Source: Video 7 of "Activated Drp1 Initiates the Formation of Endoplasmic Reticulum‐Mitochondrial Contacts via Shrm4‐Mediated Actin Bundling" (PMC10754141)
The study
The authors study Drp1, a protein central to mitochondrial fission, in vascular smooth muscle cells, Drp1-knockout mice and ischaemic rats, and test how interfering with Drp1 affects organ function after ischaemia. Rats were made ischaemic by withdrawing 50% of their blood volume; some then received a continuous infusion of the Drp1 inhibitor Mdivi (1 mg/kg).

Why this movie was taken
It is one of three contractility recordings of acutely isolated heart muscle cells (normal rat, ischaemic rat, ischaemic rat treated with Mdivi). By its caption number this is the Mdivi-treated one; nothing in the frames confirms the group. Top: transmitted-light view of a cell, no fluorescent marker, with a magenta measurement box. Bottom: analysis traces, not explained in the paper; probably the striation intensity profile (black), a windowed version (blue) and its frequency spectrum (red), with green lines marking the search range. Sarcomere lengths were calculated from such videos. Frame interval and scale are not given; 51 frames.

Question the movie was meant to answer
How do the cell and its sarcomere spacing behave over time in this treatment group?

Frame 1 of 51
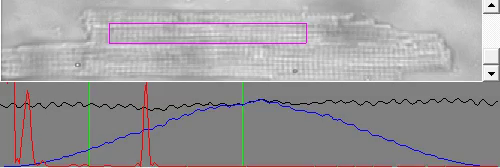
This is an adult heart muscle cell, almost certainly ventricular, freed from its neighbours but keeping its long, rod-like body and the stepped end where intercalated discs would have joined it to other cells. Its myofibrils lie in parallel, and their sarcomeres stay in register across the cell, so the alternating A and I bands, which refract light differently, give fine cross-striations without any label. Rows of mitochondria normally run between the myofibrils and probably add to the lengthwise streaks.

In a working myocyte, depolarisation opens L-type calcium channels, the sarcoplasmic reticulum releases more calcium, and calcium on troponin lets myosin pull the thin filaments inward. Relaxation needs ATP for both cross-bridge detachment and calcium pumping. Ischaemia can impair either step, so the recording asks how well the sarcomeres shorten and re-lengthen when Drp1 has been inhibited, if this is indeed the Mdivi-treated cell.

At this moment the contractile lattice is intact and orderly: the measured region gives a regular wave and one narrow spectral peak within the search range, meaning nearly uniform sarcomere spacing. With straight edges and no hypercontracture, the cell is probably at rest, but one frame cannot fix its phase or absolute sarcomere length.

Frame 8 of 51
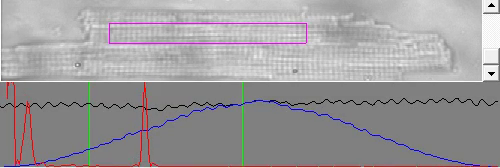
The myocyte is finishing a slow re-lengthening and settles into diastole. It grows about 0.5% longer over these frames, mostly because the stepped shoulder slides outward while the opposite tip hardly moves, and the sarcomere peak drifts toward lower frequency by a similar amount. The lengthening slows with each frame and stops near the end, so it is more than measurement scatter. No band of shortened sarcomeres travels along the cell, as a spontaneous calcium wave would produce.

A decelerating return like this fits the tail of an earlier, unseen beat, with the last calcium probably being cleared, the last cross-bridges detaching and titin bringing the sarcomeres to their slack spacing; none of these is measured. A slow settling on the dish is less likely, because sarcomere spacing changes along with cell length. The sarcomere peak stays single and narrow, so the measured sarcomeres remain in register. The broader low-frequency peak falls more, but it reflects slow brightness variation along the region rather than sarcomere length. A quiet baseline says nothing yet about contractile strength.

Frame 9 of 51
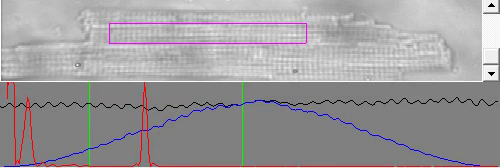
The myocyte is now at rest: its shoulder, tip and striations hold their places, and the sarcomere peak keeps the same position and narrow shape. The sarcomeres neither shorten nor lengthen measurably, and they remain in register. The slow lengthening of the earlier frames has therefore stopped, which fits relaxation running to completion. The low-frequency peak, which had been falling, now rises a little while the sarcomere peak stays put, so it is probably background fluctuation with no contractile meaning.

A steady length fits low diastolic calcium, with few force-producing cross-bridges and elastic elements such as titin holding the spacing, though calcium is not measured here. One frame step of unknown duration cannot show whether the cell will respond to a stimulus, or whether Drp1 inhibition has preserved its contraction.

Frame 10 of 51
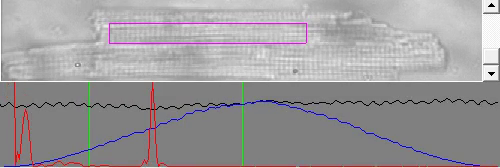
The myocyte has begun to contract. Both ends draw inward within a single frame step, and the stepped shoulder and the opposite tip come about 5% closer together. The sarcomere peak moves to a frequency about 5% higher, so, if its axis starts at zero, sarcomere shortening accounts for the cell's shortening. Stage drift would carry both ends the same way.

The peak stays narrow, so sarcomeres in the measured region shorten almost equally and remain in register. That favours a synchronous twitch, probably an action potential releasing calcium throughout the cell and letting myosin pull on the thin filaments, over a slow, local calcium wave. Calcium and any stimulus are not visible here.

The shoulder moves about twice as far as the tip, bringing part of the cell's far end into view; the tip side is probably held more firmly to the dish. The quiet frames before this were therefore diastole in a cell able to contract. Whether shortening has peaked, and how well the cell relaxes, remains open.

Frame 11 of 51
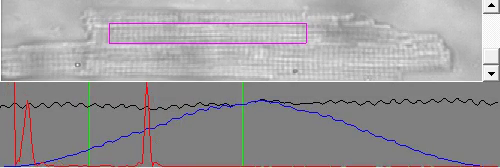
The myocyte is now relaxing. Its stepped shoulder and opposite tip move apart by about 4%, and the sarcomere peak falls to a frequency about 4% lower, so sarcomere re-lengthening accounts for the cell's lengthening. Most of the roughly 5% shortening reported a frame earlier has been recovered, and the peak is still narrow, so the measured sarcomeres lengthen together and stay in register.

This brief, reversible shortening strengthens the twitch reading and argues against sustained contracture. Underneath, SERCA and the sodium-calcium exchanger are probably lowering cytosolic calcium, ATP lets myosin detach, and compressed titin helps push the sarcomeres back toward rest length. The movie shows only the mechanical result.

With one frame near the shortened state, true peak shortening could fall between frames and exceed 5%, and the rates of contraction and relaxation cannot be resolved. The next frames should show whether the small remainder disappears; good recovery here cannot by itself be credited to Drp1 inhibition.

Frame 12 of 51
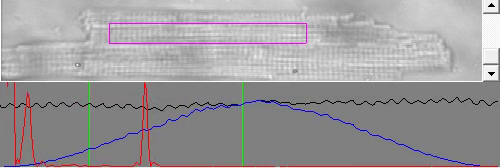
The myocyte is finishing its relaxation, and re-lengthening has slowed sharply: after about 4% in the previous step, it gains only about half a percent in length in this one. The stepped shoulder slides outward while the opposite tip barely moves, and the sarcomere peak falls by about 1%. The cell's end and the spectrum agree in direction, and the change continues the same movement.

All but about 0.3% of the resting length is now recovered. A fast-then-slow return is typical of myocyte twitches, probably because calcium removal slows as cytosolic calcium falls, the last cross-bridges detach, and titin's restoring force fades near slack length. The peak remains narrow, so no measured group of sarcomeres lags behind. Near-complete relaxation argues against lasting diastolic tension, but only a stable baseline in later frames would confirm it.

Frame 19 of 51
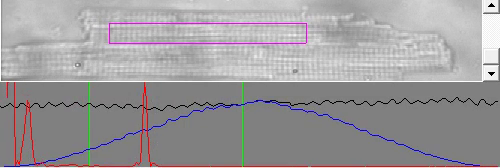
The myocyte completes the slow end of its relaxation and settles back into diastole. It lengthens by only about 0.3% over these frames, at a rate that fades steadily to nothing, with the opposite tip now creeping outward more than the stepped shoulder. The sarcomere peak stays narrow and moves by less than half a percent in the matching direction. By the end the cell is back at the length it had before the beat, so the stable baseline asked for earlier is present and no tension is seen building up.

Underneath, calcium has probably been returned to the sarcoplasmic reticulum or extruded, leaving few cycling cross-bridges and titin setting the spacing; the slow creep could be the last calcium leaving or viscous drag as the cell straightens. No after-contraction or travelling band of shortened sarcomeres appears, as can happen when an overloaded reticulum leaks calcium; smaller or subcellular releases could go unseen. The low-frequency peak falls early and then wavers without any matching sarcomere change, so it still carries no clear contractile meaning. Whether later beats match the first remains open.

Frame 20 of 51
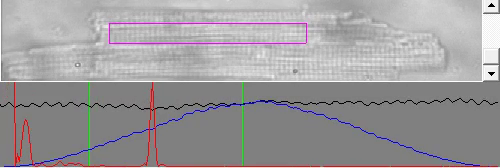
The myocyte fires a second contraction, ten frames after the first was seen. Within one frame step the stepped shoulder and the opposite tip draw inward, coming about 5% closer, and the sarcomere peak moves to a frequency about 5% higher. Shortening of the sarcomeres again accounts for shortening of the cell, and the narrow peak shows that the measured sarcomeres still act together. As before, the shoulder travels further than the tip and part of the far end comes into view, so the uneven anchoring persists.

Matching the first beat's size suggests that the sarcoplasmic reticulum had refilled and that release channels and myofilaments had recovered during diastole, although calcium is not measured. With one frame near each peak, the similarity is approximate. A ten-frame spacing would fit regular electrical pacing, but a single interval cannot separate this from spontaneous beating. Relaxation has yet to be seen for this beat.

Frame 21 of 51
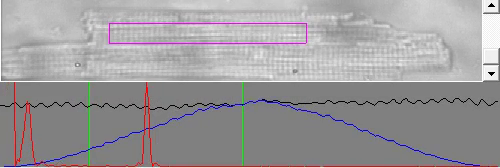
The myocyte is relaxing from its second beat, and it gives back most of the shortening within one frame step, as it did after the first. The stepped shoulder and the opposite tip move apart by roughly 3–4%, the shoulder again travelling further, and the part of the far end that had come into view slides outward again. The sarcomere peak falls to a frequency about 4% lower, so sarcomere re-lengthening accounts for the cell's lengthening. The peak stays narrow, so the measured sarcomeres let go together.

The fast early phase of relaxation therefore repeats. This suggests that calcium removal, probably mainly by SERCA, and ATP-dependent cross-bridge detachment are keeping up from beat to beat, with compressed titin helping the recoil; none of these is measured. About 1.2% of cell shortening remains, slightly more than the 0.8% left at this stage of the first beat. Because the cell is lengthening fast here, a small shift in when the frame was caught could explain that difference, although a slightly slower relaxation is not excluded.

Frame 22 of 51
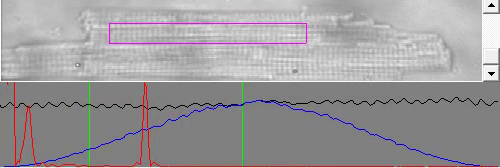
The myocyte is in the slow tail of relaxation from its second beat, as at the same stage of the first. Sarcomeres in the measured region lengthen by only about 1%, judged from the small fall in peak frequency, after about 4% in the previous step. The stepped shoulder slides outward while the opposite tip barely moves, and the cell as a whole gains about the same 1%. The peak stays narrow, with no sign of sarcomeres lagging.

All but about 0.3% of the resting length is now recovered, as after the first beat. The repeated fast-then-slow return suggests that calcium removal, probably mostly by SERCA, and cross-bridge detachment work about as well on this beat as on the last, with titin's recoil fading near rest length; none of these is measured. Two similar relaxations argue against diastolic tension building from beat to beat, but comparison with normal and untreated ischaemic cells is needed to judge Drp1 inhibition.

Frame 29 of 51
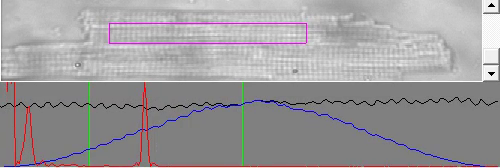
The myocyte returns fully to diastole after its second beat and stays quiet. The last 0.3% of length comes back slowly over these frames, as it did after the first beat, and the narrow sarcomere peak moves by less than half a percent in the matching direction. The same slow creep on two successive beats makes it a real last phase of relaxation rather than scatter. By the end the sarcomeres are at nearly the same resting spacing as after the first beat.

A repeated return to that baseline argues against diastolic tension building up over these two beats. Probably, calcium is again low enough that few cross-bridges cycle, and the sarcoplasmic reticulum is ready for another release; calcium itself is not measured. No after-contraction or travelling band of shortened sarcomeres is visible. The low-frequency peak dips and recovers without any matching sarcomere change, so it remains background. A contraction in the next frame would repeat the ten-frame interval and strengthen the case for regular pacing.

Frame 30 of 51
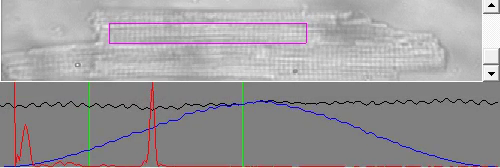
The myocyte contracts for a third time, again ten frames after the last beat. Within one frame step the stepped shoulder and the opposite tip draw inward and come about 4–5% closer, and the sarcomere peak moves to a frequency about 5% higher, so sarcomere shortening again accounts for the cell's shortening. The peak stays narrow, so the measured sarcomeres act together. The shoulder still travels further than the tip, and part of the far end comes into view; because the two ends move toward each other, this is contraction rather than stage drift.

Two equal intervals strengthen the case for electrical pacing, although a steady spontaneous rhythm is not excluded and no stimulus is visible. Similar shortening on three beats suggests that the sarcoplasmic reticulum is reloading enough calcium between beats, with no obvious weakening or alternation of strong and weak beats. With one frame near each peak, small differences would be missed, and relaxation of this beat is still to come.

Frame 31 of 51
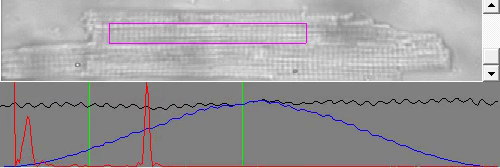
The myocyte relaxes from its third beat, again giving back most of its shortening within one frame step. The stepped shoulder and the opposite tip move apart by roughly 3%, the shoulder travelling further, and their opposite directions rule out a shift of the whole cell. The sarcomere peak falls to a frequency about 4% lower, so re-lengthening sarcomeres account for the cell's lengthening, and the peak remains single and narrow, with no sign of a measured group staying contracted.

This fast early recovery has now followed all three beats, leaving roughly 1% for the slow tail. Such consistency suggests that calcium removal, probably mainly by SERCA, and ATP-dependent cross-bridge detachment are not visibly tiring over these beats, although neither is measured. If frames happen to catch each beat at the same phase, as steady pacing might allow, the similarity would be meaningful, but the true relaxation rate is still unresolved. The return to baseline is not yet seen for this beat.

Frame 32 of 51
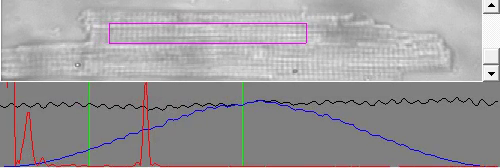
The myocyte enters the slow tail of relaxation from its third beat, as it did at this stage of the first two. Sarcomeres in the measured region lengthen by only about 1%, judged from a small fall in peak frequency, after about 4% in the previous step. The stepped shoulder and the cell edge beyond it slide slightly outward while the opposite tip moves a little the other way, so the cell itself is lengthening, by about the same 1%. The peak stays narrow, with no sign of a measured group lagging.

All but about 0.3% of the resting length is now recovered. Three similar fast-then-slow returns suggest that calcium removal and ATP-dependent cross-bridge detachment keep pace at this beating rate, with titin's recoil probably fading near rest length; none of these is measured. Progressive slowing of relaxation looks unlikely over these beats, though the sampling could hide a modest change. A stable baseline after this beat has yet to be seen.

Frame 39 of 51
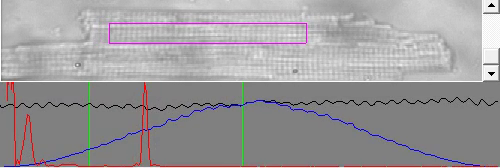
The myocyte settles into diastole after its third beat, which supplies the stable baseline still missing for that contraction. It regains its last 0.3% of length slowly over these frames, the same fading creep seen after the first two beats, while the narrow sarcomere peak moves by less than half a percent. By the end the shoulder, tip and striations hold their places.

The sarcomeres have now returned to nearly the same resting spacing after three beats, so this cell shows no build-up of diastolic shortening at this rate. Cytosolic calcium is probably low again, with few cross-bridges cycling and the reticulum reloaded, although neither is measured. No after-contraction or travelling band of shortened sarcomeres appears, and the low-frequency peak only flickers without a matching sarcomere change. If the ten-frame rhythm holds, the next frame should bring a fourth contraction; its size would further test whether the beats stay even.

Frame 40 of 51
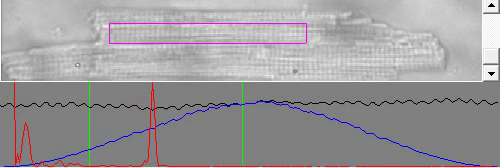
The myocyte contracts for a fourth time, on the beat the ten-frame rhythm predicted. Within one frame step the stepped shoulder and the opposite tip come about 5% closer, and the sarcomere peak moves to a frequency about 5% higher, so shortening sarcomeres again account for the cell's shortening. The shoulder travels further than the tip and the far end comes into view. The single, narrow peak shows no measured group left behind.

Three equal intervals make regular pacing the likeliest explanation, though no stimulus is visible. Four beats of similar size, without obvious alternation or decline, suggest that calcium release and reloading are balanced and that ATP supply meets demand at this rate; neither is measured. This is probably nearly unloaded shortening, so it says little about force against a load, and one sample near each peak could hide modest differences. Relaxation of this beat is still to come.

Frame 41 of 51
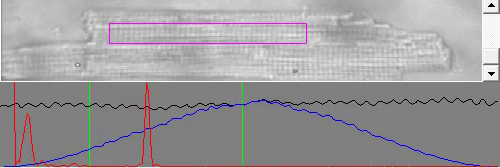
The myocyte relaxes from its fourth beat, and most of its shortening is recovered within one frame step, as after the first three. The stepped shoulder and the opposite tip move apart by about 3–4%, the shoulder somewhat further, and the far end slides outward; both ends move away from each other, so this is real lengthening rather than drift. The sarcomere peak falls to a frequency about 4% lower and stays single and narrow, so the measured sarcomeres lengthen together and account for the cell's change.

Four similar early relaxations suggest that calcium removal, probably mostly by SERCA, and ATP-dependent cross-bridge detachment show no visible fatigue at this rate, with titin's recoil assisting; none of these is measured. About 1% of shortening should remain for the slow tail, which has not yet been seen for this beat. Such consistency describes this one cell, and cannot show that Drp1 inhibition produced it.

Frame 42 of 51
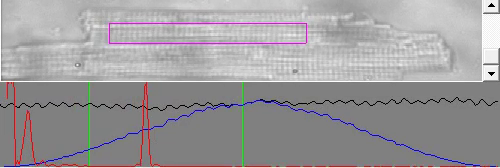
The myocyte enters the slow tail of relaxation from its fourth beat, supplying the phase still missing for that contraction. Sarcomeres in the measured region lengthen by only about 1%, judged from the small fall in peak frequency, after about 4% in the previous step. The stepped shoulder and the cell edge beyond it slide outward while the opposite tip moves slightly the other way, so the cell as a whole is still lengthening, by about the same 1%. The peak stays single and narrow, with no measured group lagging.

All but about 0.3% of the resting length is now recovered, in the same fast-then-slow pattern as before. The last calcium is probably being cleared more slowly as its concentration falls, while the remaining cross-bridges detach and titin's recoil fades; none of these is measured. Four similar tails make progressive slowing of relaxation unlikely at this rate, within the coarse sampling. A stable baseline after this beat has yet to be seen.

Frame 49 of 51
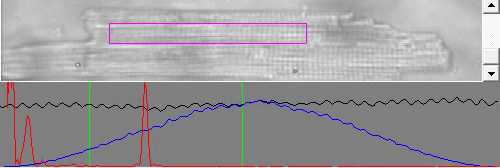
The myocyte completes its fourth relaxation and rests, which supplies the missing stable baseline, and then, in the last frame, is caught starting a fifth contraction. The last 0.3% of length returns slowly as after the earlier beats. In the final frame the stepped shoulder and opposite tip are already about 1.5% closer, and the striations in the half of the cell nearer the shoulder smear into lengthwise streaks. The striations stay sharper toward the tip side, where the cell moves least, so movement during the exposure explains the smear better than lost focus or disordered sarcomeres.

The sarcomere peak has not moved, although the striations that can still be resolved are already more closely spaced by roughly 2%, so the trace lags the picture slightly. Underneath, calcium release is probably just engaging myosin, after a diastole without visible after-contractions. Onset comes about one frame before the ten-frame rhythm predicted, which could mean a steady period slightly under ten frames as easily as an early beat.

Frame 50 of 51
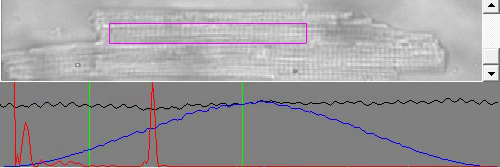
The myocyte completes the shortening it was starting a frame ago, confirming a fifth contraction. The stepped shoulder and the opposite tip come about 3% closer still, the shoulder moving further, and the far end comes into view. The sarcomere peak, which had not yet responded, moves to a frequency about 5% higher and stays narrow, so the measured sarcomeres shorten together. The striations that had smeared are distinct again, supporting rapid motion rather than damaged sarcomeres.

The shortened state falls ten frames after the last one, so the early onset raised earlier is better read as a slight shift in beat timing relative to the frames than as a premature beat. Five beats of similar size suggest that calcium release and reloading, and ATP supply to myosin, are holding steady, although none is measured. Relaxation remains to be seen, and one cell cannot show what Drp1 inhibition contributes.

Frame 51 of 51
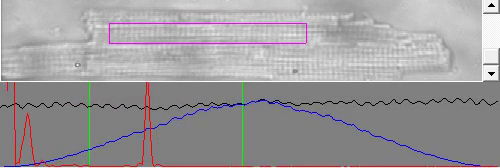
The myocyte relaxes from its fifth beat, recovering most of its shortening within one frame step, as after the first four. The stepped shoulder and the opposite tip move apart by about 3–4%, the shoulder further, and the far end slides outward. The sarcomere peak falls to a frequency about 3–4% lower and stays single and narrow, so the measured sarcomeres lengthen together and account for the cell's change.

The recording ends here, before this beat's slow tail and baseline. Across five beats the cell shortens by about 5% and re-lengthens quickly, with a steady diastolic spacing after the first four. That fits calcium cycling and ATP-dependent cross-bridge detachment in balance at this rate, although neither is measured, and sparse sampling leaves true peaks and speeds unresolved. Whether Drp1 inhibition preserved this function needs comparison with many normal and untreated ischaemic cells.

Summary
This adult, probably ventricular, heart muscle cell turns a brief activation into synchronous shortening of its sarcomeres. A calcium rise probably lets myosin pull on the thin filaments; calcium removal, ATP-dependent cross-bridge detachment and elastic recoil then restore length. None of these is measured.

The cell contracts five times, with the shortened state seen at frames 10, 20, 30, 40 and 50. Each time its ends come 4.6% closer and the spacing of its striations falls by about 5%, so sarcomere shortening explains the cell's shortening. Most length returns within one frame (11, 21, 31, 41, 51). After the first four beats about 0.3% remains one frame later, and this fades slowly over the next six or so frames. In frame 49 the cell is already 1.5% shorter and blurred by motion, showing the fifth contraction starting. The single narrow peak means the measured sarcomeres stay in register. Regular electrical pacing is likely, because the normal and ischaemic cells in the companion movies also beat about every ten frames, but no stimulus is visible. The movie ends before the fifth relaxation finishes.

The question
The movie answers partly. It clearly shows five similar twitches, rapid early re-lengthening after each, and a return to the same diastolic spacing after the first four, without obvious weakening, alternation, diastolic shortening or after-contractions. By the same measurement, sarcomere spacing falls by about 7.5% in the normal-rat cell of Movie 5 and only about 1.3% in the ischaemic-rat cell of Movie 6, so this cell's 5% lies between them. That is the direction expected if treatment preserved contraction, but it is one cell per group. Absolute sarcomere length, true peak shortening and speed cannot be given, because scale and frame interval are missing and each peak is sampled about once. Nothing in the frames confirms Mdivi treatment. Even a true drug effect need not be Drp1 inhibition alone: in vascular tissue and cells from the same kind of ischaemic model, Mdivi-1 acted partly independently of Drp1 (PMC7490562).

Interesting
1. The opening "rest" was probably the tail of an unseen beat. In frame 1 the cell is 0.5% shorter than in late diastole, between its lengths at frames 11 and 12, and it re-lengthens along the same slowing course as after later beats; the rhythm also puts a beat just before the recording. Fairly sure; earlier frames or a stimulus record would test it.

2. The shoulder moves nearly twice as far as the tip in each beat, yet striations near the shoulder, in the middle and near the tip all shorten by about 4.5–5%. Uneven activation is therefore unlikely. The cell is probably attached to the dish about two-thirds of the way from shoulder to tip, where it hardly moves (fairly sure); imaging its contacts with the dish would test it.

3. This cell gives back most of its shortening in the first frame after its peak, whereas the normal cell is still more than 4% short one frame after its own. If the frame rates match, this twitch is briefer as well as smaller. It could reflect less calcium released, faster removal, or only a different sampling phase, so I am unsure. Calcium and length recorded together at high speed in many cells of each group would test it.

